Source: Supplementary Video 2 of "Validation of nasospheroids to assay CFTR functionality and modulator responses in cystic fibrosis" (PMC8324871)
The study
The authors grow nasospheroids, hollow 3D spheres of human nasal epithelial cells from nasal curettage of healthy volunteers and cystic fibrosis patients. They measure changes in sphere area after forskolin to assess the CFTR chloride channel and test modulator drugs.

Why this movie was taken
The authors embed spheres in Matrigel to hold them still for imaging, and compare two ways of doing so. In condition 1, spheres form in suspension and are embedded the day before imaging; in condition 2, fresh cells are put in Matrigel from the start. This movie shows a wild-type (healthy donor) nasospheroid from condition 2, to document how its cells are oriented. No drug or stimulus is stated for this movie. The image is greyscale, apparently transmitted light, with no visible fluorescent marker; one optical plane on a confocal microscope. One image per second for up to 1 min (60 frames), played at 7 frames per second. Scale bar 20 µm.

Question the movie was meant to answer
In a nasospheroid grown in Matrigel from the start, can cilia be seen, and if so, where on the sphere are they and which way do they face?

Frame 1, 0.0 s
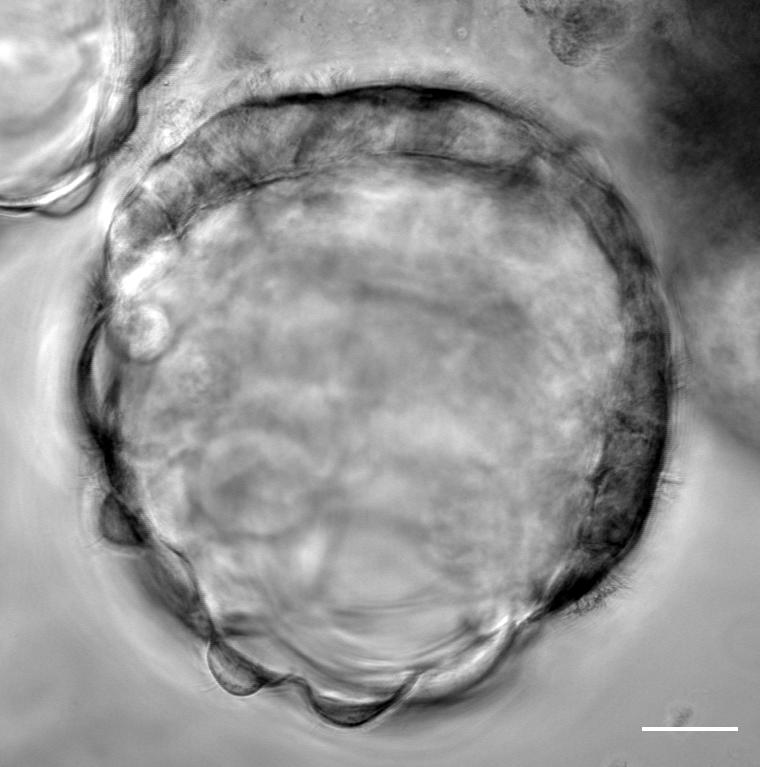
A nasospheroid is a hollow ball of nasal airway epithelium, one cell layer thick in most places, around a fluid-filled lumen. In the nose, ciliated cells carry motile cilia on their apical face, where dynein motors bend the axonemes to move mucus. CFTR sits in the same apical membrane, so cilia also mark which way the channel probably faces. If the apical side lines the lumen, forskolin-driven chloride and fluid secretion should swell the sphere; if it faces out, secretion should tend to shrink it. This movie tests that orientation without a stated stimulus.

Here the healthy-donor epithelium has closed around a wide lumen, making a sphere roughly 125 by 135 µm. Its cells are tall along the upper and right walls, about 10-15 µm, but flattened or bulging singly outward along the lower left. The tall cells bear a fine, hair-like fringe on their outer surface, clearest as a tuft of several micrometres at the lower right, with further patches along the top and on the right and left flanks. No comparable fringe lines the lumen in this plane, so these cells appear apical-out. Most airway organoids grown in Matrigel are basal-out instead (PMC10762242), whereas nasal explant spheroids kept in suspension carry their cilia outside (PMC5364668); perhaps these cells kept a polarity set before embedding. One frame cannot show whether the cilia beat. A rounded body against the inner left wall may be a shed or extruding cell.

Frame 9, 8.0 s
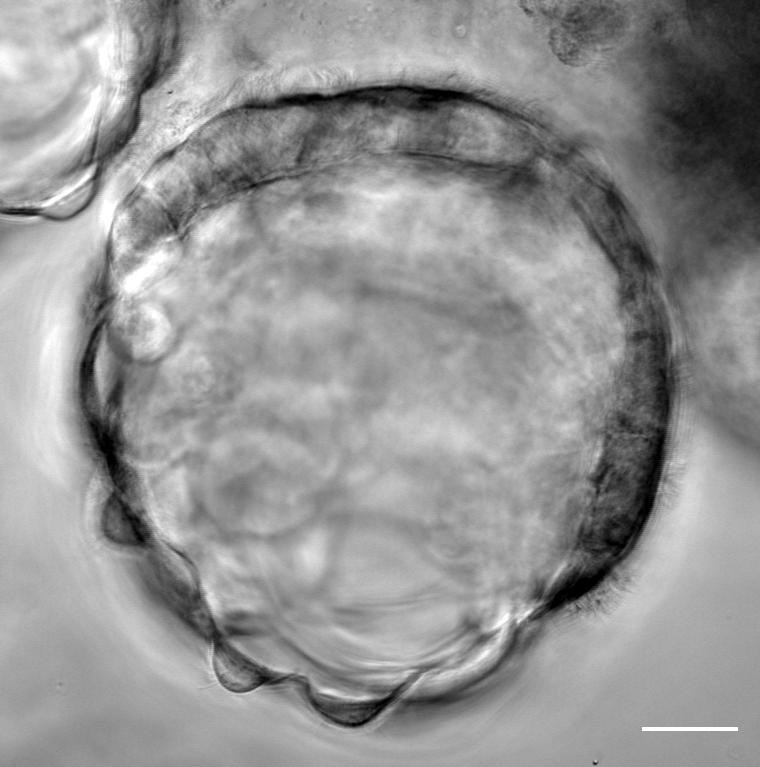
Ciliated cells on the outer surface are very probably beating and already driving a current around the sphere. Along the top and the right flank the fringe is almost unrelated from one second to the next, and the lower-right tuft splays and regroups, while the wall beneath and its luminal edge keep the same pattern. Cilia of healthy nasal spheroids beat about nine times a second (PMC5364668), so one image per second catches unrelated phases and cannot give frequency or stroke direction.

Two granular bodies travel one behind the other from below the sphere along its lower-right side. The first covers about 25 µm in four seconds and the second about 40 µm in six, both gathering speed from roughly 4 to 8-9 µm/s as they near the ciliated wall. That rules out Brownian motion and shows that this space is fluid; faster travel near the cilia suggests they are the pump, although bulk flow could contribute. Granules in the cleft between the two spheres are also rearranged. The sphere and its neighbour shift by half a micrometre at most, too little to explain the changing fringe.

The luminal face shows no comparable flicker, which strengthens the apical-out reading in this plane. The rounded body stays against the inner wall, so it may still be attached. Wall and lumen show no clear size change, as expected without a stimulus over eight seconds.

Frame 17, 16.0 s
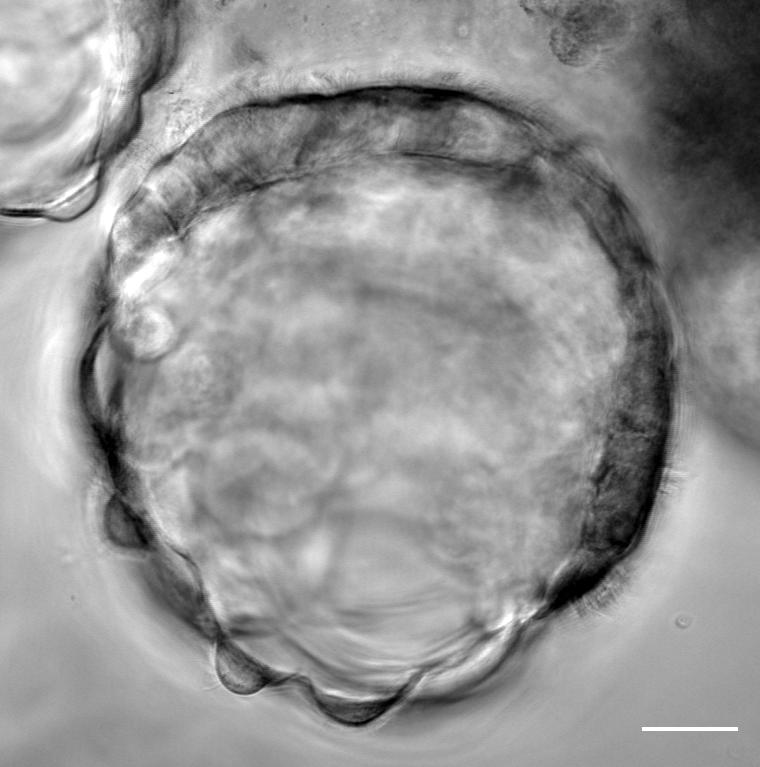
Fluid is still flowing past the sphere, and the beating outer cilia are the likely pump. A third body, probably the same one throughout although its sharpness changes, takes the route of the earlier two: from below the sphere outward and then up past the tufted lower-right wall, covering roughly 35 µm in eight seconds. It starts at about 2 µm/s and reaches about 6 µm/s as it nears the ciliated wall, so the flow is probably faster there. The run is much too directed for Brownian motion, and stage drift cannot explain it because the sphere and the debris clump above barely move.

On the opposite side, a dark speck that had hovered off the thin lower-left wall begins to move up along it, about 18 µm in eight seconds, and a pale granular clump comes into view ahead of it. Convection remains possible, since cilia and particles cannot be linked stroke by stroke and both streams run the same way. Either way, these surroundings must be liquid or very loose gel, leaving the cilia room to beat.

The tuft and the left-flank fringe keep changing shape, and material in the cleft is still being rearranged. One bulging lower-left cell also carries a few fine outward filaments, possibly sparse cilia. The lumen, wall and rounded inner body show no clear change.

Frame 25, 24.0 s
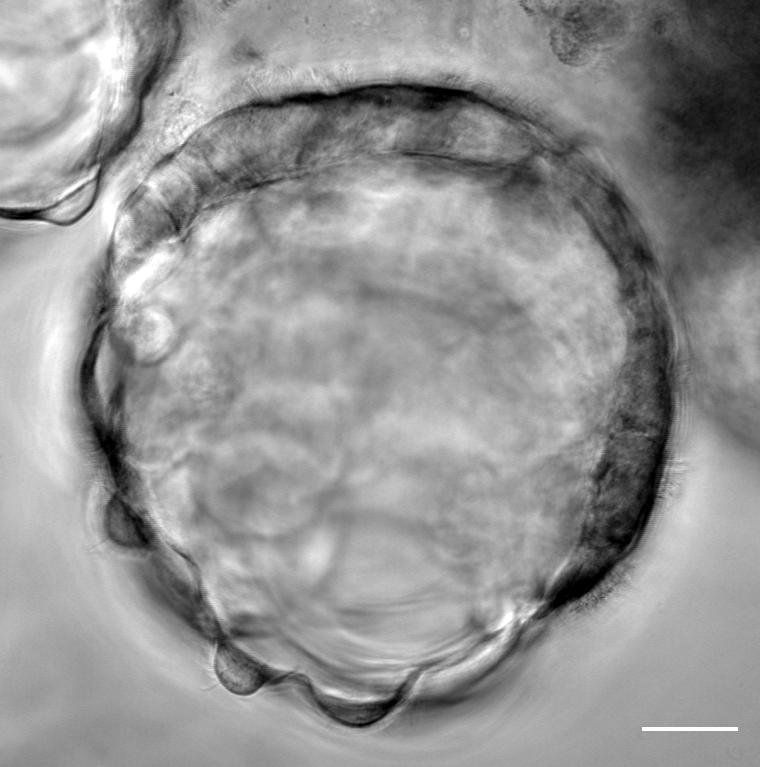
The current beside the left flank turns sharply away from the sphere, which makes local ciliary pumping more likely. The pale clump rises close past the upper bulging cell at about 6-8 µm/s and then, just above that cell, is carried straight outward at about 5 µm/s until it leaves the field. The dark speck behind it first closes in on the bulging cell, is lost for a moment, and reappears on the same outward path. A uniform drift would not approach this wall and then leave it at a sharp angle, and a fine fringe is visible on the wall near the turn, so cilia there probably throw the fluid outward. Two particles still cannot map the whole flow.

On the opposite side, the body near the lower-right wall is last seen clearly at 17 s. A bright body lies closer to the ciliated flank at 19 s and may be the same one, about 12 µm from its position at 16 s, but the link is uncertain.

The lower bulging cell's filaments change angle and number from second to second while staying rooted on its outer face, and its upper neighbour also shows fine projections. This favours sparse motile cilia, although flow could bend passive strands. The lower-right tuft is more compact, consistent with another beat phase. Lumen size, wall thickness and the inner rounded body are unchanged.

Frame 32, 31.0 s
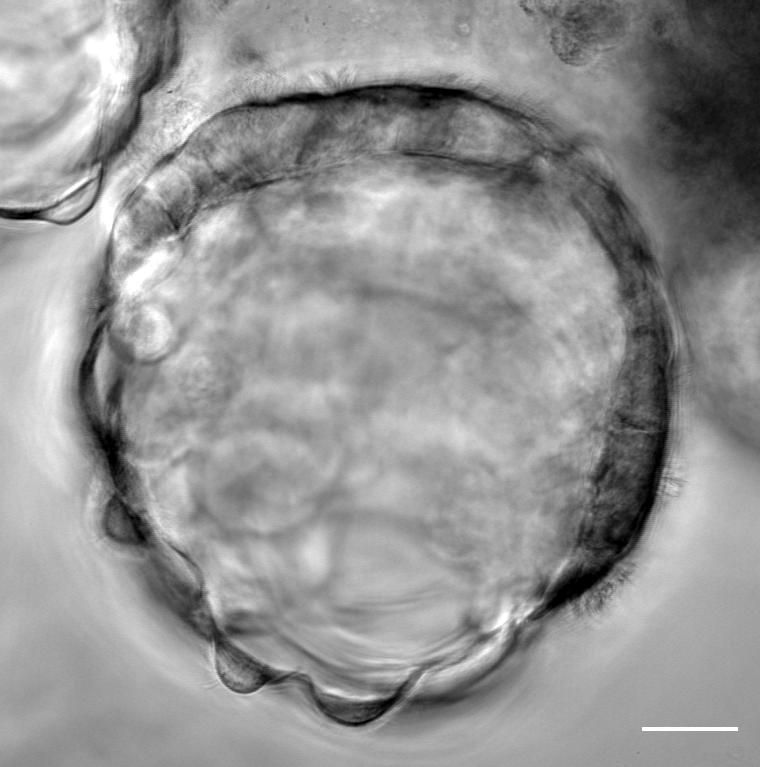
The outer ciliated surface is still active, with no sign that the beat has stopped or moved to the luminal side. The lower-right tuft, compact at 24 s, opens into separate spikes about 5 µm long, close to the roughly 6 µm of human airway cilia (PMC5510807). Along the top, the fringe now resolves into distinct strands rooted on the tall cells, and a smaller tuft on the right flank also changes shape. These strands arise from the cells themselves, so they are unlikely to be adhering debris or mucus. Because a confocal image is built line by line while cilia beat, each strand need not be one cilium or bundle, and its slant need not be a true posture.

Granules in the cleft between the spheres keep being rearranged, yet dark specks remain there rather than streaming through. The cilia may be churning material held in mucus or trapped in the narrow gap. Elsewhere only faint, out-of-focus bodies pass, so these seconds say little about the outer current; a lack of particles does not mean that it has stopped. The bulging lower-left cell's filaments are fainter, so its sparse cilia remain tentative. Lumen, wall and inner body are unchanged.

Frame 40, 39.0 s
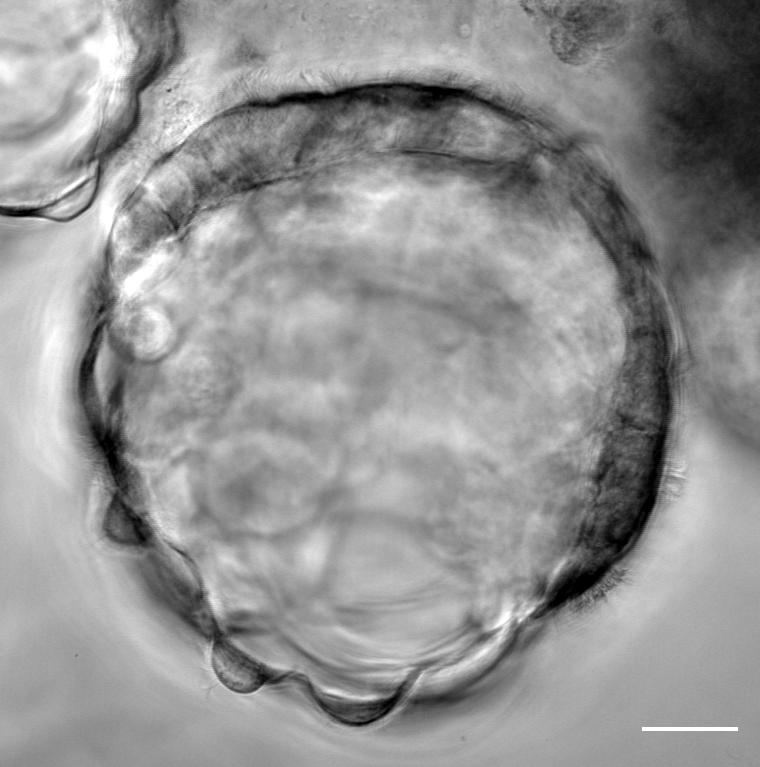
The outward-facing cilia are still at work, and the pattern has not changed: airway cells on several parts of the outer wall bear motile cilia, with no matching movement on the luminal face. The lower-right tuft, splayed at 31 s, is now gathered into a lower, denser brush. The right-flank tuft also keeps changing shape, and the top fringe appears as slanted, curved hairs along the tall cells. The bulging lower-left cell again shows fine filaments pointing outward, so their earlier fading was probably a matter of focus or beat phase; sparse cilia there remain likely but unproven.

The fluid outside still carries material away from the left flank. A granular clump appears near the ciliated tuft there at 33 s, a similar one lies about 10 µm farther out at 34 s, and by 35 s it is gone. If they are the same, this repeats at the upper flank the outward throw seen near the bulging cell at about 20 s, as expected if cilia push fluid off this side, though two images cannot fix a path. Cleft granules keep shuffling around a dark speck that stays put, consistent with churning in trapped mucus. Lumen, wall and inner body are unchanged.

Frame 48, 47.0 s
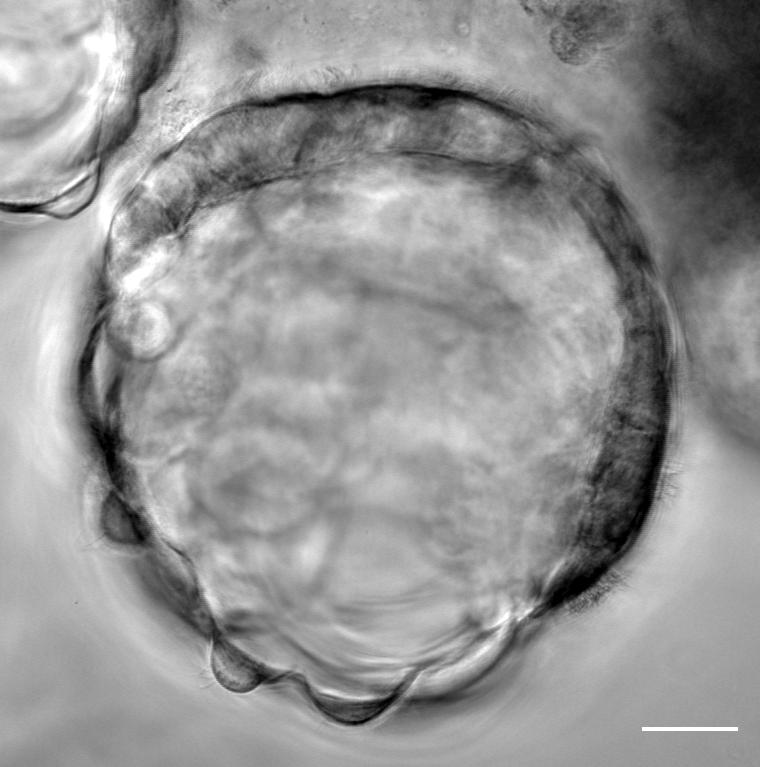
The lower-right current is persistent: a fourth body takes the same route as those in the first 16 s. It enters below the sphere at 42 s and by 47 s has been carried about 25 µm outward and up past the lower-right wall, speeding up from about 4 to 6 µm/s as it goes, while the cilia beside it keep changing shape. Such repetition argues for a steady circulation rather than chance drift, with the outer cilia as the likely pump. Off the thin lower-left wall, small dark specks only creep upward, so flow is slow where cilia are sparse or farther away.

Ciliated cells probably also occupy that thin wall. Fine hairs fan out from around the upper bulging cell, with one filament at its lower edge clearer than at 39 s, and the lower bulging cell's hairs point away from the sphere. Both sets are rooted on the cell surface and keep changing between views, which favours sparse motile cilia over passive strands, though one image per second cannot show a stroke. These cells probably bulge because they are rounded within a stretched wall; whether they are healthy or being extruded is unclear.

The lower-right brush stays dense while its tips rearrange. Cleft granules continue to shuffle around the persistent dark speck. The luminal face remains without visible cilia in this plane, and lumen size, wall and inner body are unchanged.

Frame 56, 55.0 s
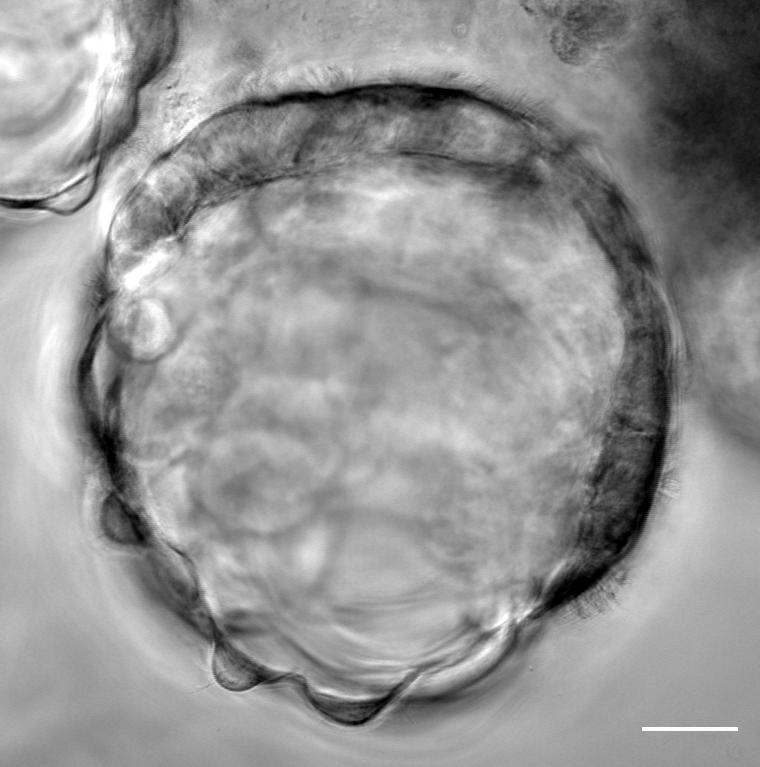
Outward-facing cilia remain active almost a minute into the recording, now most clearly on the left flank, where tall epithelium meets the thin wall. The tuft there is a dark smear at 47 s, fine bristles at 48 s, blurred again around 50-51 s, and a spiky fan at 55 s. The wall and the rounded inner body beside it hold still, so a focus shift is unlikely and rapid beating fits better. The lower-right brush has opened again into separate spikes. The body in the lower-right current comes back into sharper view at 48-49 s, now moving at 8-9 µm/s just outside the ciliated wall, about twice its speed farther away, so the flow again looks fastest near the cilia. The neighbouring sphere also slides by slightly under a micrometre while the debris clump hardly moves, which fits a soft or liquid setting.

The lower bulging cell now shows mainly one long outward filament, and its upper neighbour's hairs have faded, so sparse cilia there remain probable rather than proven. The luminal face still shows no cilia, and lumen size is unchanged. The healthy-donor sphere thus keeps an apical-out arrangement in this plane despite growing in Matrigel; CFTR probably faces outward too, but is not seen here.

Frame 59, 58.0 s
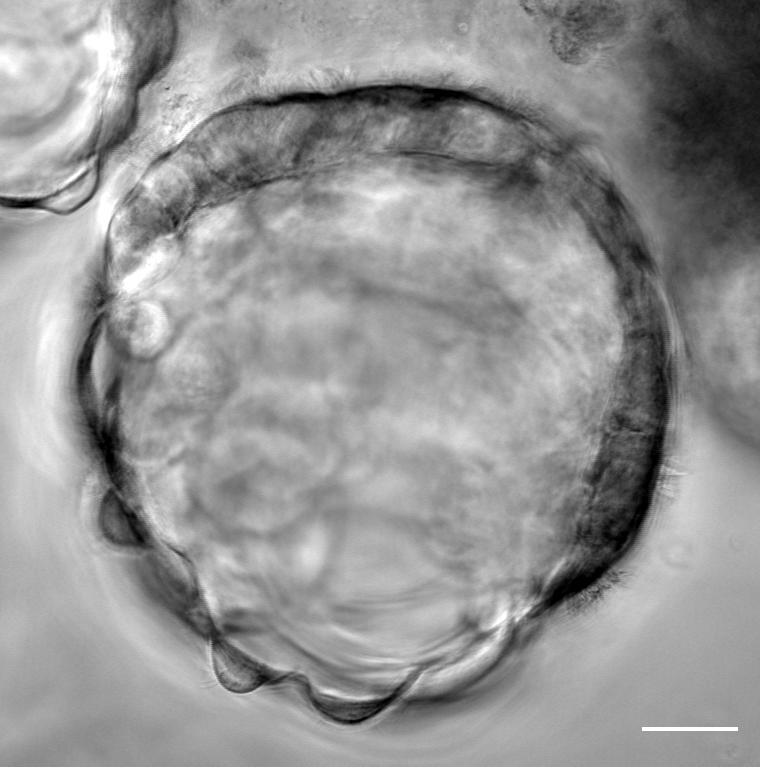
The outward-facing cilia are still beating as the recording ends. The lower-right brush, in separate spikes at 55 s, is a denser, slanted mat by 58 s, while the right-flank tuft again sends fine hairs straight out. The left-flank fan is still bristled at 57 s but less distinct at 58 s, although the wall beneath it holds still. The lower bulging cell, which showed one long filament, again has several fine hairs close to its outer face, so sparse motile cilia there remain likely.

Material still moves through the outer fluid. A rounded body on the familiar lower-right route shows as a wide, faint ring at 57 s and a smaller, sharper one about 4 µm farther along at 58 s, so it is probably rising or sinking into the focal plane as the current carries it past the cilia. The flow therefore also runs across the plane, which helps explain why other specks, such as one beside the left flank at 56 s, appear only once.

That fluid may help explain the apical-out polarity: if liquid separates these cells from the Matrigel, the gel may give them little basal cue. This is a guess, because the gel boundary is not visible. The luminal face still shows no cilia in this plane, and lumen size is unchanged.

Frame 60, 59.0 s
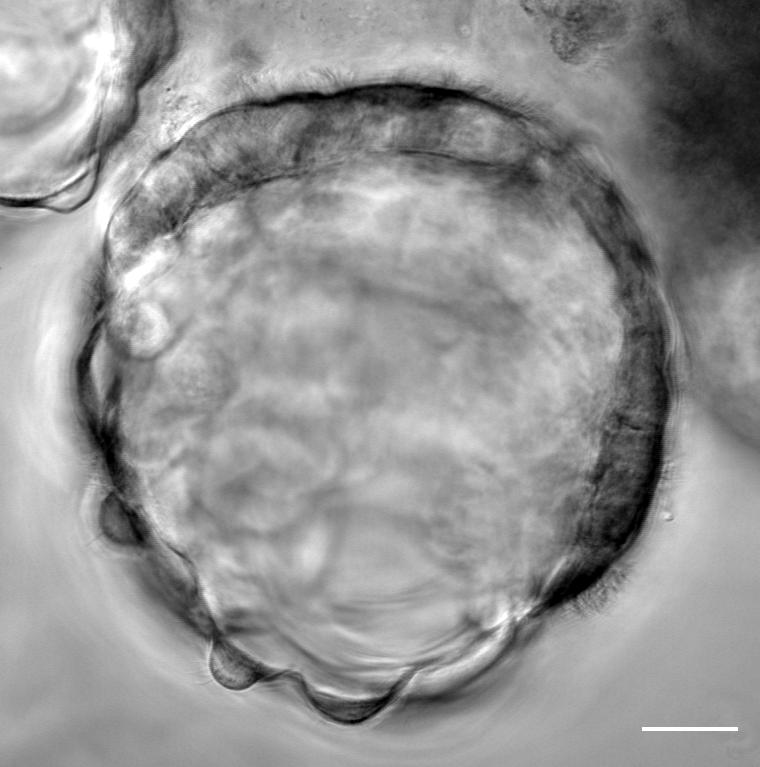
The airway cells' outward-facing cilia are still moving in the final second. The right-flank hairs that stuck straight out at 58 s are no longer distinct, the dense lower-right mat has loosened into fine, curved strands, and slanted hairs are clearer along the top. The upper bulging cell has a thin filament pointing outward, while the lower one keeps hairs on its outer face.

The faint rounded body beyond the lower-right wall is gone, and a small bright particle now sits closer to the right flank. It is probably the same body, because its ring had already been shrinking into focus along this route; it then moved about 8-10 µm in one second, along and toward the ciliated wall, as fast as any body seen on this side. Cleft granules still shuffle around the same stationary speck.

The lumen is unchanged and its face shows no cilia, so this plane supports apical-out polarity in Matrigel; other planes could differ.

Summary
A nasospheroid is a closed airway epithelium around a fluid-filled lumen; its ciliated cells beat apical cilia to move fluid and mucus. In this healthy-donor sphere, tall cells form the upper and right walls, while the lower-left wall is thin with bulging cells. From 0 s, cilia project from the outer surface along the top, left flank, right flank and lower right. Along the top and right flank their pattern is almost unrelated from one second to the next, while the wall and its luminal edge keep theirs. This indicates beating, although one image per second cannot give frequency or stroke direction. Bodies repeatedly take one route past the lower-right wall (two in 0-7 s, one in 8-16 s, one in 42-49 s, one near 57-59 s), speeding up from about 2-4 to 6-10 µm/s near the cilia. On the left, two particles rise along the wall and are then thrown outward (15-23 s). The surroundings here are therefore fluid and probably stirred by cilia. Bulging cells also carry fine filaments, probably sparse cilia. Sphere diameter changes by less than 1% over the minute, with no stimulus stated.

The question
Yes: cilia are visible on the outer surface, in patches, and they face outward, away from the lumen. The movie answers this clearly for the imaged plane, but only partly for the whole sphere. The lower-right tuft at 0, 39 and 55 s and the top fringe at 31, 39 and 59 s show it best; changes from 48 to 55 s on the left flank support motility. No cilia or flicker appeared on the luminal face, though short or out-of-focus cilia could be missed. Cilia on the bulging cells are probable (47 and 59 s). The companion movie of a sphere embedded only the day before imaging also shows cilia outside, so this sphere gives no sign that growth in Matrigel from the start reverses polarity. Apical-out polarity follows from the cilia; CFTR's position is inferred, and one sphere cannot show how common this is.

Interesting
1. Fluid circulates beside a sphere nominally grown in gel (0-23 and 42-59 s), and on the left it turns sharply outward (18-21 s). Airway organoids in Matrigel are mostly basal-out, while gel loss or absence favours apical-out (PMC10762242). Cilia may clear a liquid pocket, or the gel may never have touched these cells. The bodies move far slower than beads beside nasal cilia in water, tens to a few hundred µm/s at the ciliated edge (PMC5510807), perhaps because the medium is thicker, the patches are sparse or the bodies are farther away. Fluid: sure; ciliary pumping: probable; cause of the polarity: a guess. Test with labelled Matrigel, tracer beads and fast imaging, with and without cilia arrested.

2. The lumen is wide although the cilia face outward. If the apical side is outside, sodium absorption through ENaC could draw fluid inward and inflate the sphere, and forskolin-driven secretion might then shrink it. Moderately plausible; no transport was measured here. Test by staining CFTR, ENaC and a basolateral marker, then following area after amiloride, or forskolin with and without a CFTR inhibitor.

3. The thin wall contains bulging cells with outward filaments (0-59 s). They could be ciliated cells stretched by lumen pressure, or cells being extruded. Filaments: sure; cilia: probable; cause: unknown. Test with acetylated tubulin, junction and caspase-3 staining, plus hours-long imaging.

